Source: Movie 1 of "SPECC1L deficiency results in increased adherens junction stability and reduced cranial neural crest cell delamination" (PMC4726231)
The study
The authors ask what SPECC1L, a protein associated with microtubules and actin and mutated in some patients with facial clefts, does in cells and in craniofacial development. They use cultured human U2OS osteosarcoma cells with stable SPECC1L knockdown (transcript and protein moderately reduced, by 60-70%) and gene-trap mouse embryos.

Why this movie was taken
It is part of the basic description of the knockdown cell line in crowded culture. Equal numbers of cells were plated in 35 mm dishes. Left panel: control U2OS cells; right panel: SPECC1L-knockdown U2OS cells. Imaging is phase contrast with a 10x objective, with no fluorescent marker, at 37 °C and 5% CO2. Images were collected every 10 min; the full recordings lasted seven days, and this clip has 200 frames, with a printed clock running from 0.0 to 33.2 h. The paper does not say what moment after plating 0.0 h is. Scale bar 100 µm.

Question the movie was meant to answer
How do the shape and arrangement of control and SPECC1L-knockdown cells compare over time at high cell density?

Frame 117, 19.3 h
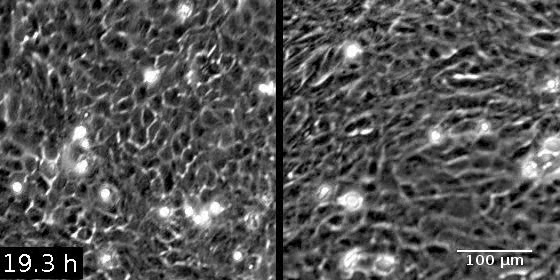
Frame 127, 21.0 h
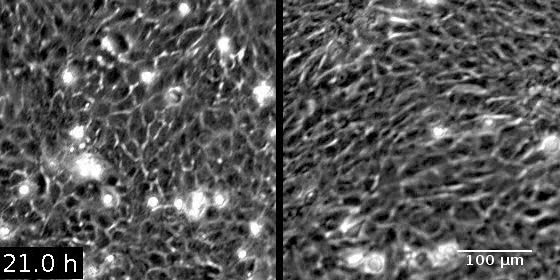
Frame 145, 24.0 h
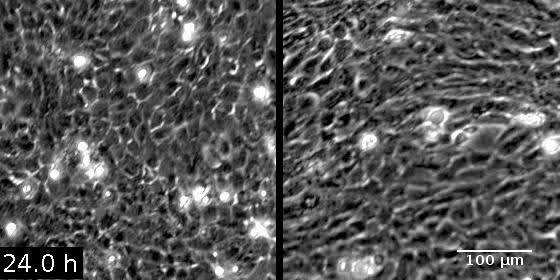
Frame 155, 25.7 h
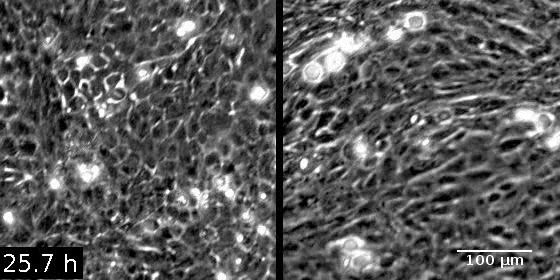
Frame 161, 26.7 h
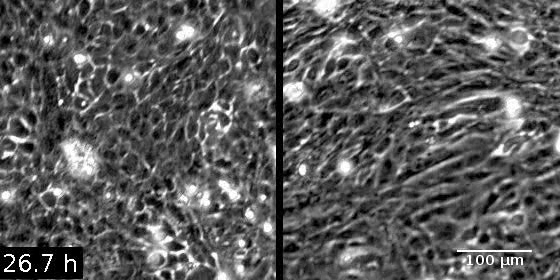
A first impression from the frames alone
Knockdown alignment grows into one curved, field-wide nematic arc. Seen: local streams present from the start merge after about 18 h into one bent, continuous arc that survives repeated rounding and re-spreading. The control sheet shows only local, changing alignment. Established: elongated cells in dense culture can behave as active nematics, whose domains grow by losing defects and whose bent regions often flank a +1/2 defect. Inference: modest SPECC1L loss may move U2OS from an isotropic, polygonal packing to a nematic one, so the phenotype may be collective and not only a change in single-cell shape. Unequal density, or a chance choice of an aligned field, could give the same picture.

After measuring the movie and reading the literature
Knockdown cell sheet's existing curve slowly tidies itself
In the one filmed field of crowded SPECC1L-knockdown bone-cancer cells, a gently curved common grain that was already present at the start became cleaner and longer-ranged over the last 15 hours, while the one control field beside it did not gain order.

Three tests that the interpretation needs cannot be run: replicate fields, matched nuclear density and SPECC1L rescue. There is one knockdown field, one control field and no other movie, so what follows describes two fields, not two cell lines.

When the clip begins, the knockdown sheet already has a curved grain, steep on the left (about 38 degrees) and near horizontal on the right. The average direction map of the first 20 frames agrees with that of the last 20 at 0.83, and the curved part correlates at 0.59, outside the range for shifted maps. The bend does not strengthen. So the first reader's story of streams merging into an arc after 18 hours is wrong: the arc is the starting condition.

What changes is tidiness and reach. From about frame 111 (18 h) field-wide order stays above its earlier peak, 0.69 in the first half and 0.82 in the last 50 frames. Correlation over 160 um rises from 0.49 to 0.70, and point defects drop from about three of each sign to about one or fewer. This holds in 5 of 5 filter settings; control order rises in 0 of 5. The gain is uneven: 12 of 16 blocks improve, mostly by repair at top left. The contrast with control also depends on scale: with fine gradients and wide averaging the control starts nearly as ordered (0.75 against 0.78), and part of its later decline may reflect accumulating round cells (r = -0.62).

The simplest reading is ordinary. The paper reports that these cells elongate when crowded, and crowded elongated cells align. Order and local anisotropy rise together (r = 0.87), but with slow trends removed the link is 0.46, no stronger than in the control (0.44), so shape as the cause is inferred. Movement runs increasingly along the cell axis, yet velocity correlation does not spread, staying at 32-43 um. Nothing seen requires an active-nematic mechanism or a driving +1/2 defect.

The paper measures only single-cell elongation (Fig. 7G). Its Fig. 1F shows another aligned knockdown field, split into domains: local alignment recurs, a single arc does not. Supplementary Figs S1-S3 were opened and measure no alignment.

Shape-dependent alignment and post-confluence loss of patches are known in fibroblasts (PMC7719137). Specc1l-mutant palatal mesenchyme shows a 33% shorter velocity correlation (PMC7809270); the contrast with rising body-axis order here is what is left to follow. I rate it a new case of a known kind.

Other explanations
Not mutually exclusive.
1. Chance choice of an already aligned field that then tidies, with no special kd effect on range (about 30%). For: arc present from the start; Fig. 1F has mixed domains; at one filter setting the control starts almost as ordered (0.75 versus 0.78). Against: within-field rise in 5 of 5 settings, none in the control.

2. Density difference (about 20%). For: equal plating only, time zero unknown. Against, weakly: dark-blob counts are similar (control 232 to 269, kd 235 to 251), but this is not a nuclear count.

3. Substrate guidance, such as a scratch or dish edge, fixing the curve (about 15% as a contributor). For: pattern stays put for 33 h while cells move. Against: no groove is visible; untested.

4. Focus or contrast change (about 5%). Against: small sharpness change, same direction in the control.

5. Rounded cells (under 5% for the kd rise; r = -0.15). A real contributor to the control decline is possible (r = -0.62), which would exaggerate the contrast.

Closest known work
Nearest: PMC7719137 (opened in passages). Confluent fibroblasts align into swirls; rounder cells give a shorter orientation coherence length; it cites earlier work in which patches progressively decrease after confluence to a single parallel array. Same: shape sets range, domains anneal. Differs: fibroblasts and collagen coating, no SPECC1L.

PMC7809270 (opened in passages), same group, 2021. Wild-type palatal mesenchyme cells at high density form oriented domains up to 1 mm; Specc1l mutants show a 33% SHORTER velocity correlation length. Same: SPECC1L and multicellular order at density. Differs: mesenchyme, mutant, motion rather than body axis, and loss reduces coordination.

PMC10505199 (opened in passages): E-cadherin loss and density shift the hexatic-to-nematic scale in MDCK sheets. Differs: adhesion lost, fixed epithelium.

PMC11459176 (abstract only): model of friction- and motility-driven nematic order.

Left as new: a time course of rising body-axis order in one SPECC1L-knockdown U2OS field, while velocity range stays short.

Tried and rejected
- Arc assembled from separate streams after 18 h: rejected.
- Growing bend, or a +1/2 core flanking the arc: rejected for the field in view.
- Focus drift, stage jumps, duplicated frames: rejected apart from defocused frame 129.
- Rounded cells as cause of the kd rise: rejected; not rejected for the control decline.
- Growing flow packs: rejected, velocity range flat or lower.
- Noise as source of order: rejected.
- Frame-by-frame shape-order coupling as a kd-specific signature: not supported, detrended r 0.46 in kd and 0.44 in control.
- Matched segmented nuclear counts: not achieved.

